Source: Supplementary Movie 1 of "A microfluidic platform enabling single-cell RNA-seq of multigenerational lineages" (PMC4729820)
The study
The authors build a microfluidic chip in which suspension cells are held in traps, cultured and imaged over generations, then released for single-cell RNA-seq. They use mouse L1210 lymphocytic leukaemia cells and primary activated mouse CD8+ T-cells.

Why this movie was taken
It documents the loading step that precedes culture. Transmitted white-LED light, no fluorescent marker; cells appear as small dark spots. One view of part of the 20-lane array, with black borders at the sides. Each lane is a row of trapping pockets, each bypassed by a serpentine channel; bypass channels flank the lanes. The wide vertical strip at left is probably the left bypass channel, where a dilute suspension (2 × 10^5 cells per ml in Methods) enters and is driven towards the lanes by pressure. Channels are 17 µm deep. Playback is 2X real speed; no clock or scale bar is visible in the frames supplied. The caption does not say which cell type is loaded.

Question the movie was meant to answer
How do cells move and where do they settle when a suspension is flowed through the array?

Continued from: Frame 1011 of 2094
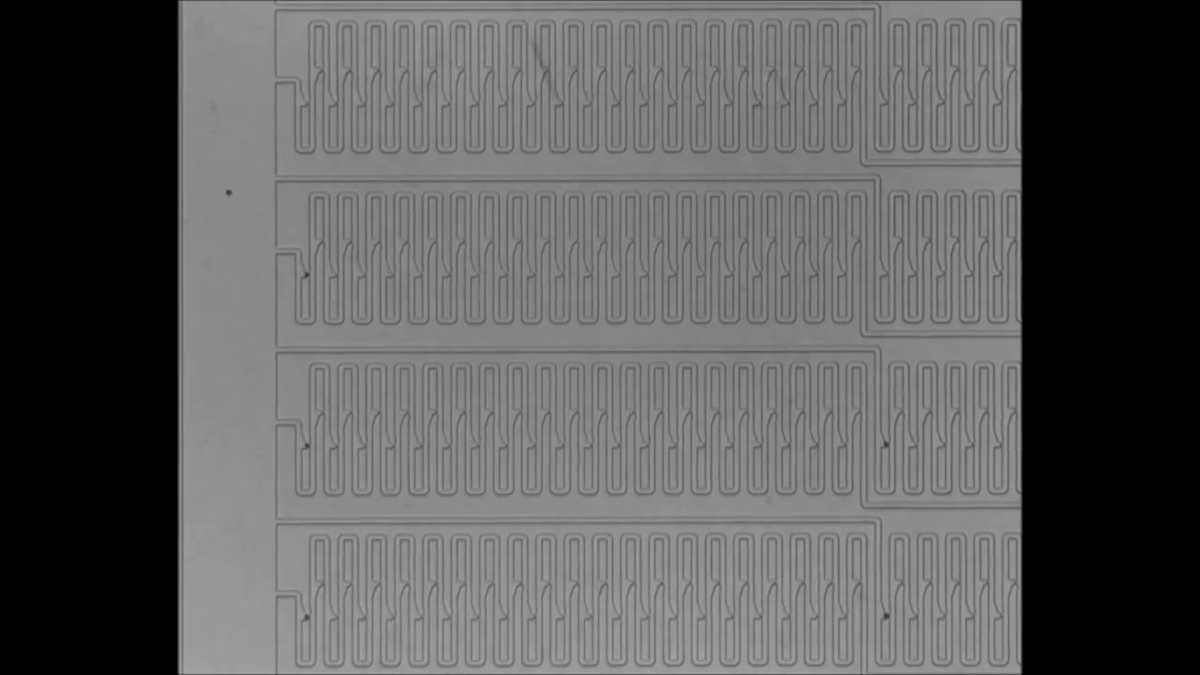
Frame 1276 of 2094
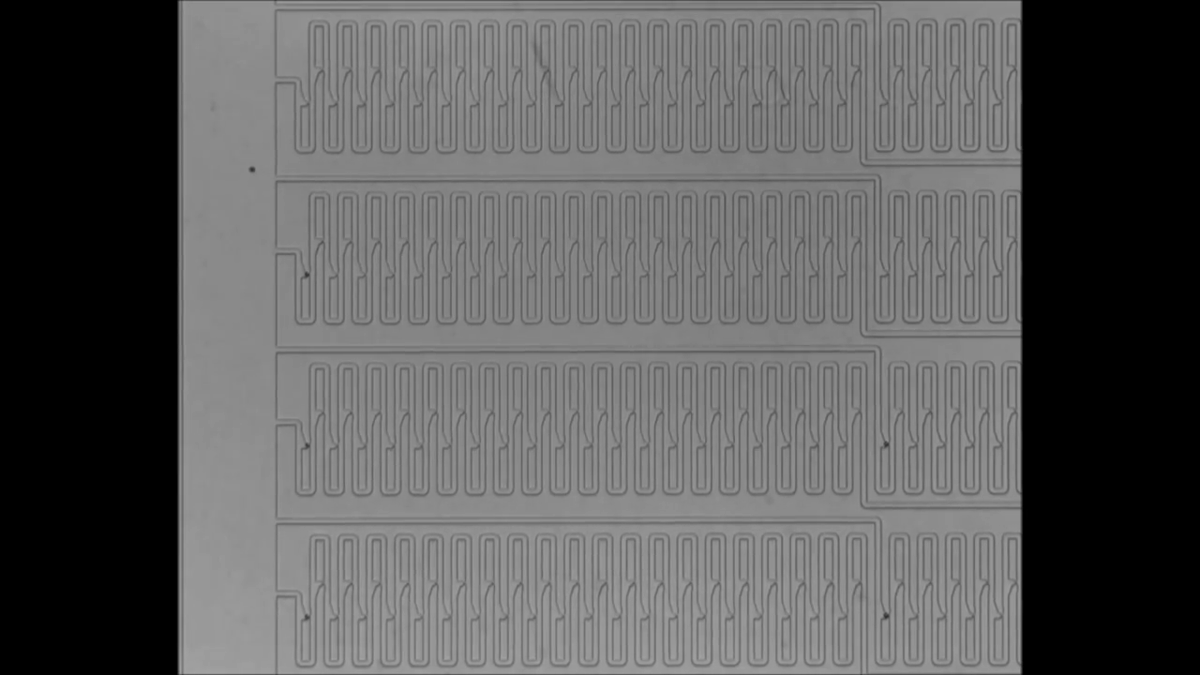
The slow cross-flow is still pulling the remaining free cell toward the lanes, while evenly repeated kicks keep it level with one entrance. The cell cut its distance to the lane-side wall by about half, in small steps of similar size. Along the channel it made no net headway: it drifted past the opening of the straight passage, was kicked back across it about every 15 frames, and drifted past it again. Because its sideways movement continued through each change of direction, fluid must be leaving steadily through the lanes.

This supports the idea that cancelling the through-flow widens the reach of capture, since a cell from mid-channel is now nearing the wall. The passage beside it still leads to an empty pocket, and so long a hold at one opening is hard to explain as drift in the pressures. The operator is probably waiting for this cell to enter.

All five captives stayed in place, consistent with lodging. No cell has met an occupied pocket, so the detour remains untested.

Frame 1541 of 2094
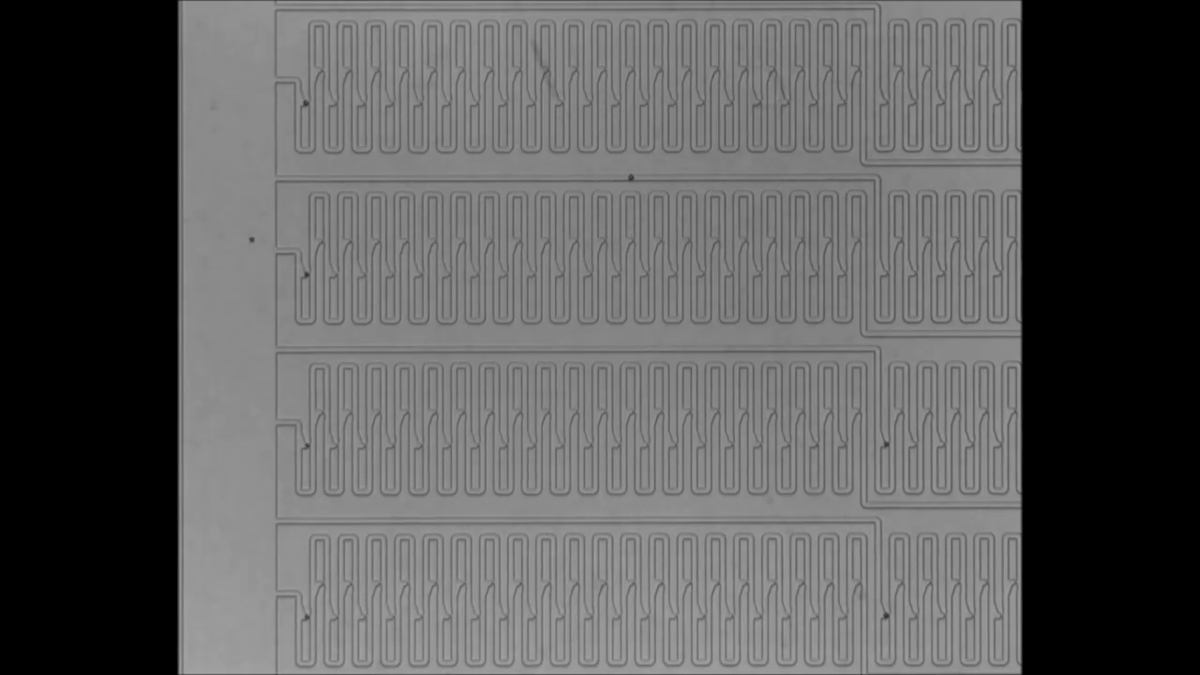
The array has now captured a sixth cell, so every lane's own first pocket in view is occupied. The cell held beside the straight passage entered it first. A surge then moved a newcomer, which had come in from the far end and hovered there, down to the last empty lane mouth. Kicks held it at that mouth until it was drawn in, and it settled in the first trap, though only briefly so far.

The passage cell is more than halfway along. Its steps roughly doubled during a second, stronger surge late in the interval and fell back when that ended, so flow across the lanes again rose with the supply pressure. It is heading for pockets that are still empty.

That surge also exchanged the free cells. A smaller body that had entered from the near end and hovered around the occupied first lane, too far from the wall to enter, was swept out. Another cell was carried in from the far end past two filled lane mouths' worth of channel; it is now drifting steadily back and lies beside an occupied lane. If drawn into that mouth, it would give the first test of the detour. The five earlier captives held still.

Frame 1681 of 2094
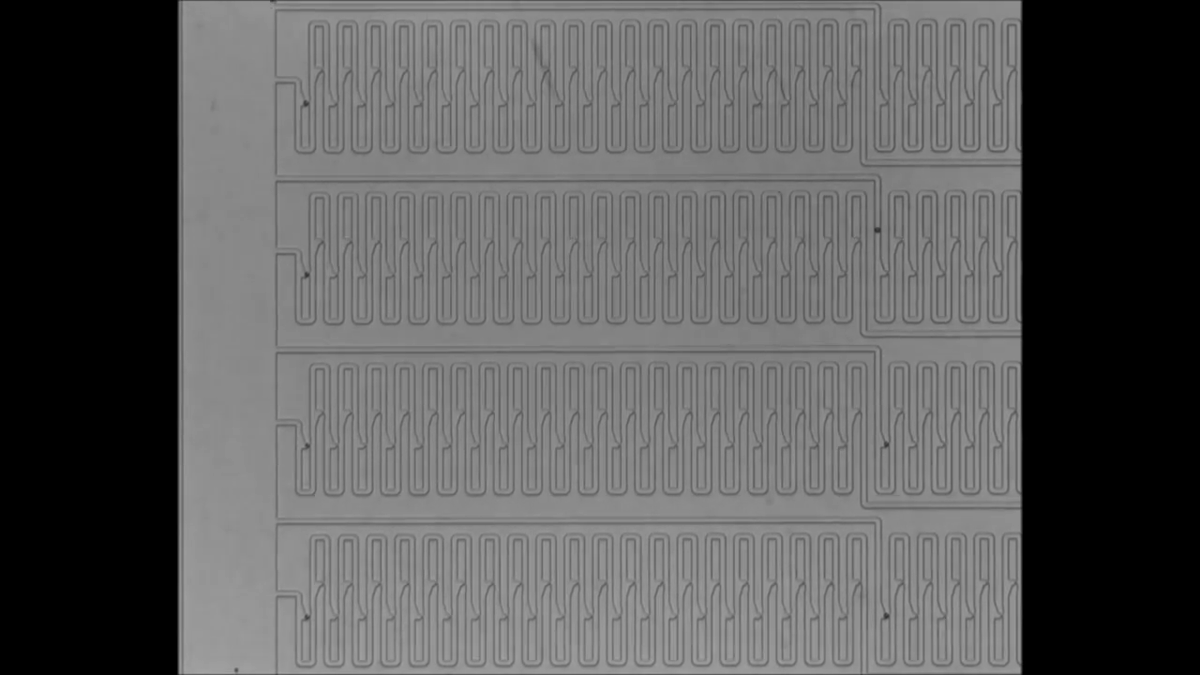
Pressure across the lanes has carried the passage cell almost to its trap. It covered the rest of the straight passage, turned the corner and is now partway down the last leg toward the empty first pocket of the next set. The turn barely slowed it, as expected of a body carried in laminar flow through a channel of fairly constant width.

The kicks ceased for the first half of the interval, and without them the free supply-channel cell drifted steadily past a passage opening and the occupied fourth lane's mouth, briefly leaving view. Its miss need not mean the filled pocket repelled it: nothing held it at that mouth, it was still about two cell diameters off the wall, and an open detour should keep drawing fluid. Kicks then resumed and returned what is probably the same cell to the last straight passage, whose pocket is still empty. They have held it there, rocking across the opening, while it came to within half a cell diameter of the wall. Kicks that stop for transport and resume at a vacant entrance look deliberate.

The detour remains untested. All six captives held still, including the newest, which now looks lodged. A smaller cell-like body has just entered from the near end.

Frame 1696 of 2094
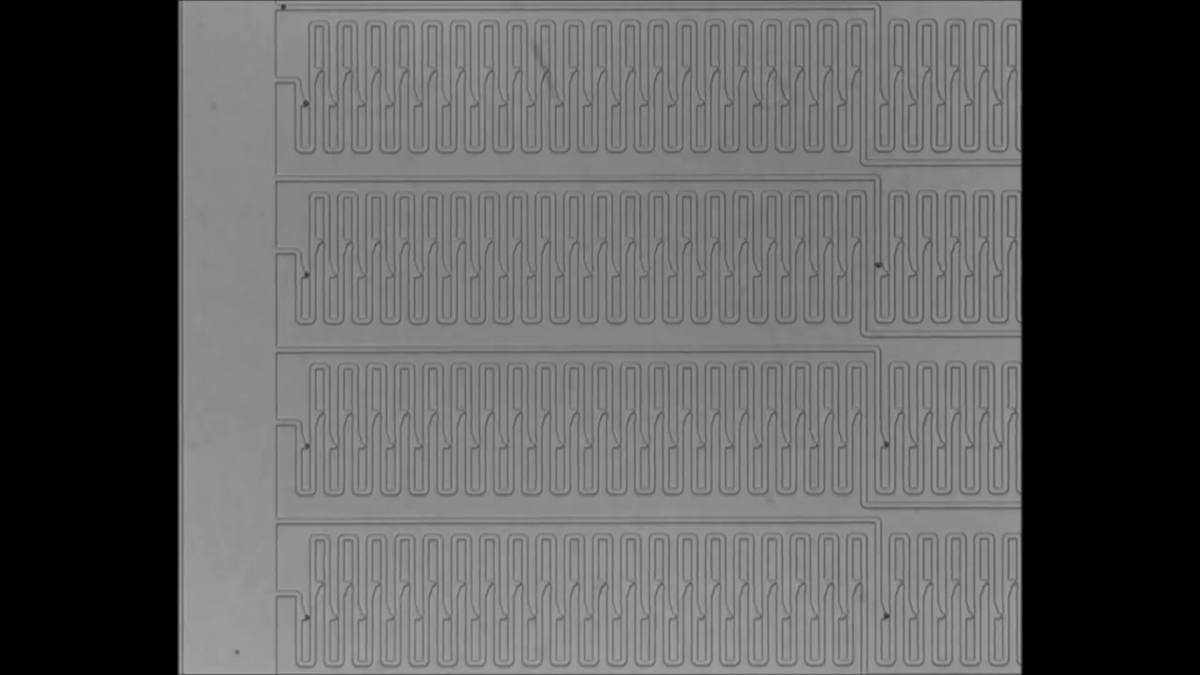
The flow has brought the passage cell to the brink of its trap and routed another cell into the last unused straight passage in view. The passage cell came down the final leg in nearly even steps and now lies about one cell's width short of the narrow gap, edging toward it. That slight sideways turn is expected if an empty pocket takes much of the flow, but the cell has not yet lodged.

One more kick served the other capture. The cell being held at the passage was carried back beside the wall just past its mouth, then drifted forward again and was drawn in. The newcomer at the near end vanished and then re-entered on nearly the same line, as expected if one kick moved both. Only the wall-hugging cell was captured, which supports the idea that position decides entry.

The passage cell took its longest step during the kick, so lane flow again rose with it rather than reversing, and all six captives held still. The detour remains untested.

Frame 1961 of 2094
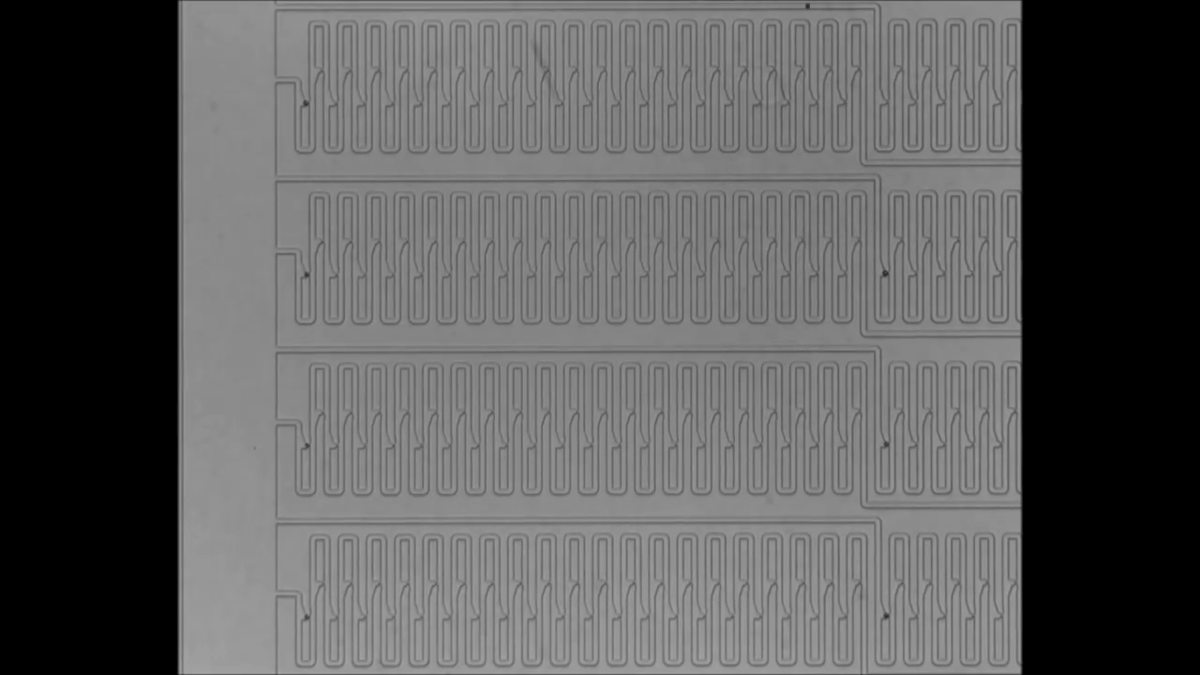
The flow has captured a seventh cell. The passage cell that was a cell's width short of its trap shifted into the gap early in the interval and has not moved since. That quick final step fits an empty pocket taking most of the local flow, and the sustained hold favours lodging. In the fourth lane's passage, the other cell advanced at a nearly constant pace and is nearing the corner, heading for the last empty first pocket of the sets in view.

No kick interrupted the supply flow, and the small newcomer drifted steadily past every entrance and out of view, moving only about one diameter toward the wall. It crossed too soon for the cross-flow to bring it in. It also slowed by about a fifth as it passed the lanes, direct support for the idea that fluid drains into them along the way. With the supply flow steady, the passage cell was steady too. The kicks stopped once a cell was on its way to the last vacant set, as expected if they were used to hold chosen cells at entrances.

A still smaller, fainter speck now in the supply channel may be debris or a cell fragment. The six earlier captives held still. Each of the seven stopped at the first trap it met, so the detour remains untested.

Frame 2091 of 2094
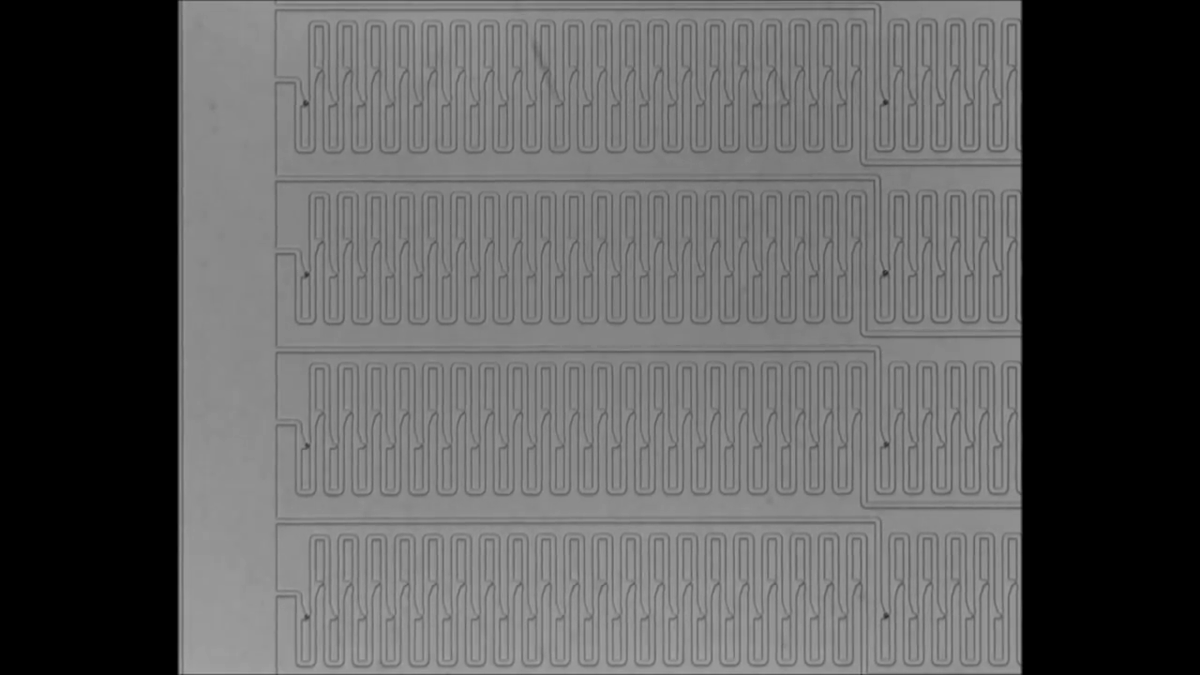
The flow has captured an eighth cell, so each of the eight sets of traps in view now holds one cell in its first pocket. The last cell kept nearly the same pace around the corner and down the final leg, entered the gap and then stayed there. The faint speck drifted out at the far end without being held at any entrance. The seven earlier captives did not shift, and no further cell is visible.

Eight cells reaching eight entrances without a repeat would be unlikely, well under 1%, if each chose at random. The kicks give a likely reason: they held cells at vacant entrances and ceased once the last vacancy was spoken for. The operator was therefore probably steering by adjusting the supply pressures, although a cell plugging its pocket might also reduce that entrance's inflow.

Because the chip is meant to follow lineages, starting each set with one founder makes sense. In the companion time-lapse of an L1210 lineage, one daughter keeps the first pocket and the other goes on to the next, so the empty pockets downstream serve as places for descendants. No cell met an occupied pocket here, so this footage shows capture at the first empty trap but leaves the detour untested.

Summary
Fluid carries each lymphocyte through the array and holds it at a narrow gap, so a cell that does not attach to a surface can stay in place while medium passes. The supply channel has a steady drift that is opposed, for most of the movie, by short kicks every 12 to 15 frames and by occasional longer surges. Meanwhile fluid drains one way into the lanes. The two are linked: cells in the straight passages never reversed, but they sped up with each kick and about doubled their speed in the largest surges. Times are given as frame numbers because no frame rate is supplied.

The visible array began empty (frame 1). By frame 145 a cell had settled in the first pocket of one lane, and it stayed. By about frame 453 a second cell had travelled a straight passage to a set of pockets farther along. Four pockets were occupied by 697, five by 873, six by 1505, seven by 1705 and eight by 2049. All eight entered after kicks or a surge had brought them to a vacant entrance while the cross-flow moved them to the wall. Unheld bodies drifted or were swept past. No captured cell was seen to leave.

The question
The movie answers the question partly. It clearly shows the routes: cells move along the supply channel from either end, edge toward the wall, then enter either a lane mouth leading to a nearby pocket or a straight passage leading to a later set (frames 241, 746, 1541). They settle in the first empty pocket they meet, giving one cell in each of eight visible sets by the end. Captives held still through every kick and surge, which favours lodging. In a companion film of the same device, cells leave their gaps when the lane flow is reversed, so lane flow here probably kept its direction.

It does not show what happens at an occupied pocket, because no cell met one. In traps of this kind, a lodged cell is known to divert flow to the bypass loop (PMC4661846), and the companion lineage film shows daughters reaching successive pockets, but this movie does not test it. Fluid paths were inferred from cell motion.

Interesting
First, eight cells filled eight entrances without a repeat. The kicks held cells at vacant entrances, for example from about frame 793 to 1397 at one passage. They stopped while a cell was being moved on (frames 1517 to 1601) and once a cell had entered the last vacant route (after 1693). I am confident of the pattern. Deliberate steering is the likeliest cause, but the movie does not show who or what set the pressures, and lodged cells may also reduce inflow to their own entrance. Loading at fixed pressures, with tracer beads to map flow before and after capture and a record of the applied pressures, would separate these explanations.

Second, two cells arrived close together and then entered different sets. They were probably chance neighbours, but could be recently divided sisters, making two founders related rather than independent. My confidence is low. Mixing differently dyed cells or carrying heritable DNA barcodes would reveal how often neighbours share ancestry.

Third, if cells are chosen by an operator, the founders may not be a random sample. Two small bodies crossed the view without being held at an entrance, perhaps by chance or because they looked like fragments. All eight captives also stayed at their gaps while flow continued; small or easily deformed cells might slip through, and sustained pressing could alter gene expression. These are guesses, since no cell was seen to slip through. Comparing size and stiffness before and after loading, and RNA from trapped and untrapped cells, would test them.

